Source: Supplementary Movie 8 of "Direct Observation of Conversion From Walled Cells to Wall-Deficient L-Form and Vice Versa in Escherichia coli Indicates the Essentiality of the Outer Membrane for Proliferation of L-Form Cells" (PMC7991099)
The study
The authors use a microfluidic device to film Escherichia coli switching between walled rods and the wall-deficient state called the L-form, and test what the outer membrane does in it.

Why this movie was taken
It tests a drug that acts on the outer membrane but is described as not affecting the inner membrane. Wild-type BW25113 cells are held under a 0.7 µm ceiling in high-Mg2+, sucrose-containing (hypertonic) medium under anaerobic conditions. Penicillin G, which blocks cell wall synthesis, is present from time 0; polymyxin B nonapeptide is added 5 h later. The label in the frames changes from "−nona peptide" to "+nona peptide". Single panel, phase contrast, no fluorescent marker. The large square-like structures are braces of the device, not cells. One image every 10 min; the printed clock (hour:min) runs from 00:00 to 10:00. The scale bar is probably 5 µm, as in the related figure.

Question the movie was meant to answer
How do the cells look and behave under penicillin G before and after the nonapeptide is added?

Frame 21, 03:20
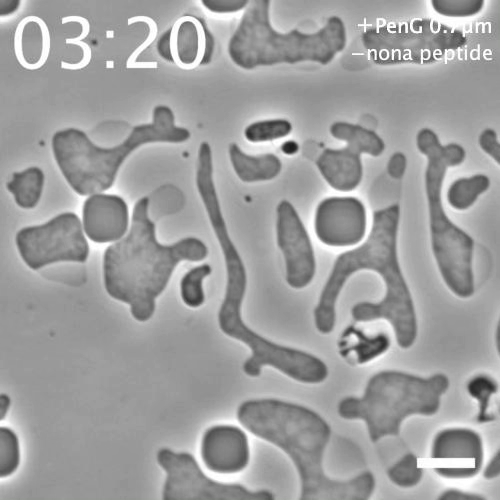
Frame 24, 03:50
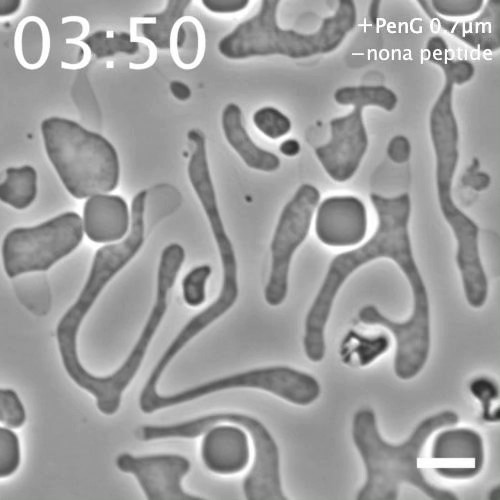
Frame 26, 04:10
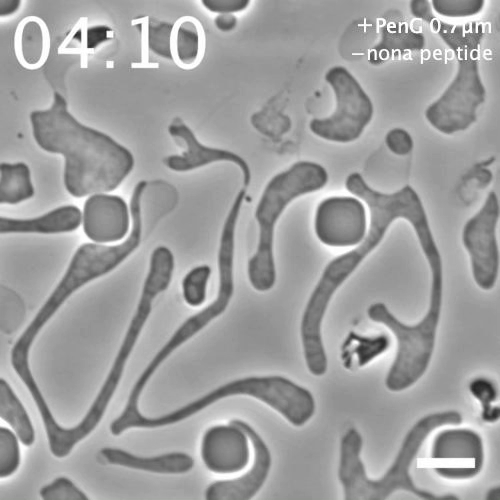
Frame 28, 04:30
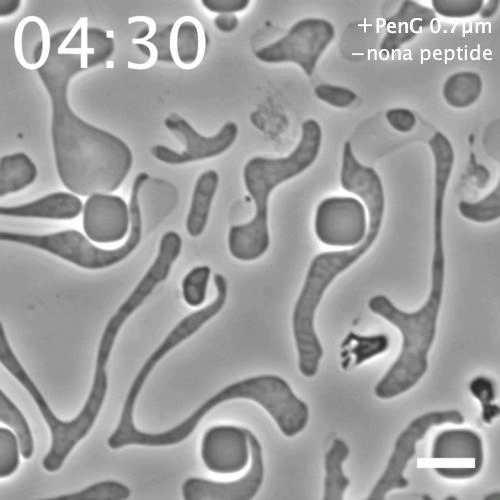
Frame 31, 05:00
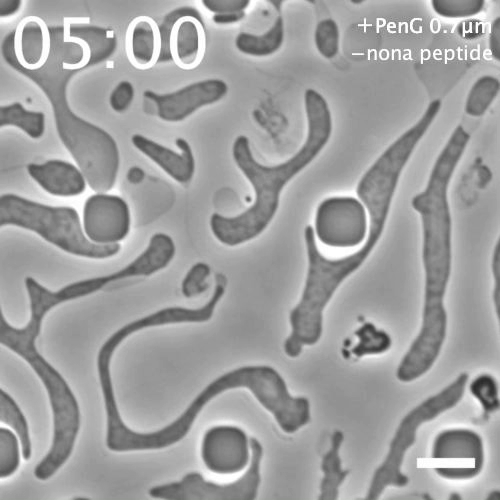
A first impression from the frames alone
Cytoplasm divides while one pale envelope still joins the pieces. Seen: dense cytoplasm breaks into two (03:20, 03:40) while a thin-bounded pale pocket spans the gap. At 04:30 one enlarged pocket links three cytoplasmic bodies near the middle brace, and its link to one half parts by 04:40. Inference: inner-membrane fission comes first and a shared outer membrane delays release, so one 'cell' is briefly several protoplasts in a common periplasm. All of this precedes the nonapeptide, so it belongs to the wall-deficient state. It matters because division without a coordinated septum would need two separate membrane scissions, with different rules for each layer.

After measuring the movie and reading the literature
Wall-less bacteria can split inside one pocket
In wall-less E. coli, five clear splits (and one weaker) before the drug showed the dense cell contents breaking apart while one thin-edged pale pocket still spanned the gap, and three other splits noted in the same period showed no such pocket.

When E. coli loses its wall under penicillin it becomes an amoeboid L-form that still has two membranes, and to make two cells both must be cut. What could not be tested comes first: this movie has no membrane or periplasm dye and one frame per 10 minutes, so outer-membrane identity, a continuous periplasm and complete inner-membrane fission are inferences. A tether below resolution is possible, and the pocket's grey does not differ consistently from medium.

What is seen is clear. The middle-brace cell carries a pale pocket from about 01:50. At 03:10 its arm is a thin dense strip along the pocket; at 03:20 the strip is gone and the pocket spans the gap. Profiles and thresholding find the strip and nothing as dense afterwards. At 04:20 a second strip crosses below the same pocket; at 04:30 it has broken and one pocket touches three bodies; by 04:40 the right body is free. The upper-left, lower-right and right-hand cells add one split each.

Of nine splits noted before the drug, five show a clear pocket, one is weaker, and three show none: a T-shaped body and two pinches of the long central cell. The count is not exhaustive. Elsewhere, pocketed splits appear in Movie 9 before its drug and Movie 2; none was noticed in Movie 5's matched panel, though its low-magnesium panel has one. Movie 1 was too small to score at 0.7 µm; at 1.1 µm its cells have pockets without dividing.

The interpretation needs trimming. In the one cell timed, the pocket preceded the split by about 90 minutes, so it is not simply a product of inner-membrane fission. A separate rule for each layer is not shown, and whether pockets guide splitting is untested.

The paper partly has it: cytoplasm dividing inside an intact outer membrane, at 1.1 µm after drug removal. It speculates that at low ceiling both membranes may divide simultaneously, but about reversion, so this movie argues against it only by extension. Figure 5B skips the relevant times. Labelled crescent periplasm is known in Vibrio spheroplasts, although that paper says E. coli spheroplasts lack the excess; uncoupled layers are known in walled tol-pal mutants. What remains new is the wild type under penicillin at 0.7 µm: a new case of a known kind. A periplasmic fluorescent protein bleached across a pocket would decide it.

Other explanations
1. A thin tether below resolution or out of focus keeps the bodies one cell. For: fine dark pocket edges, no dye. Against: in f25 both edges are alike (149-150) and look like the pocket rim; the right body parts by f29. Not excluded; about 0.12.
2. The pocket is a ghost or vesicle lying between cells. For: free pale discs in Movie 2; lumen has the grey of medium. Against: followed on the same cell from f12, its edges run into the bodies. About 0.05.
3. Phase halo. Against: halo is bright and unbounded, the pocket has dark edges. About 0.02.
4. General rule that inner-membrane fission always comes first and a shared outer membrane delays release. Against: 3 of 9 noted splits have no visible pocket, and in the one cell timed the pocket predates the split. About 0.1. A very brief shared stage in those splits, missed at 10 min per frame, cannot be excluded.
5. Nonapeptide effect. Against: all 9 counted splits precede it, and Movie 9 shows the same before its drug.

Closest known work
PMC7991099 (source, read in full) is nearest: several cytoplasms in one outer membrane during reversion at 1.1 µm. Left as new: the same arrangement in wild-type cells still under PenG at 0.7 µm, alongside pocket-free splits.
PMC10602287 (passages opened): V. cholerae spheroplasts with periplasmic mCherry and cytoplasmic GFP show a crescent of excess periplasm; supports what a pale crescent is. It states that E. coli spheroplasts (lysozyme or cefsulodin) do not show a periplasmic excess, which counts against simple transfer to E. coli.
PMC7391070 (passages opened): tol-pal mutants fail to invaginate the outer membrane at septa; walled cells, and chaining now attributed to uncut peptidoglycan.
PMC5533458, PMC7066135 (abstracts only): coordination of outer-membrane constriction with septation.
PMC5123018 (abstract only): Listeria L-form vesicle progeny; Gram-positive.

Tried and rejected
Halo or focus artefact (profiles). Dense tether (profiles; threshold connectivity with positive controls f20 and f27). Duplicate frames. Nonapeptide effect (timing; Movie 9). Universal 'inner membrane first' rule (3 pocket-free splits). Pocket grey as an identity test: no consistent contrast with medium. Threshold test failed for the upper-left cell. Two literature searches gave nothing relevant, so absence from print is not established.

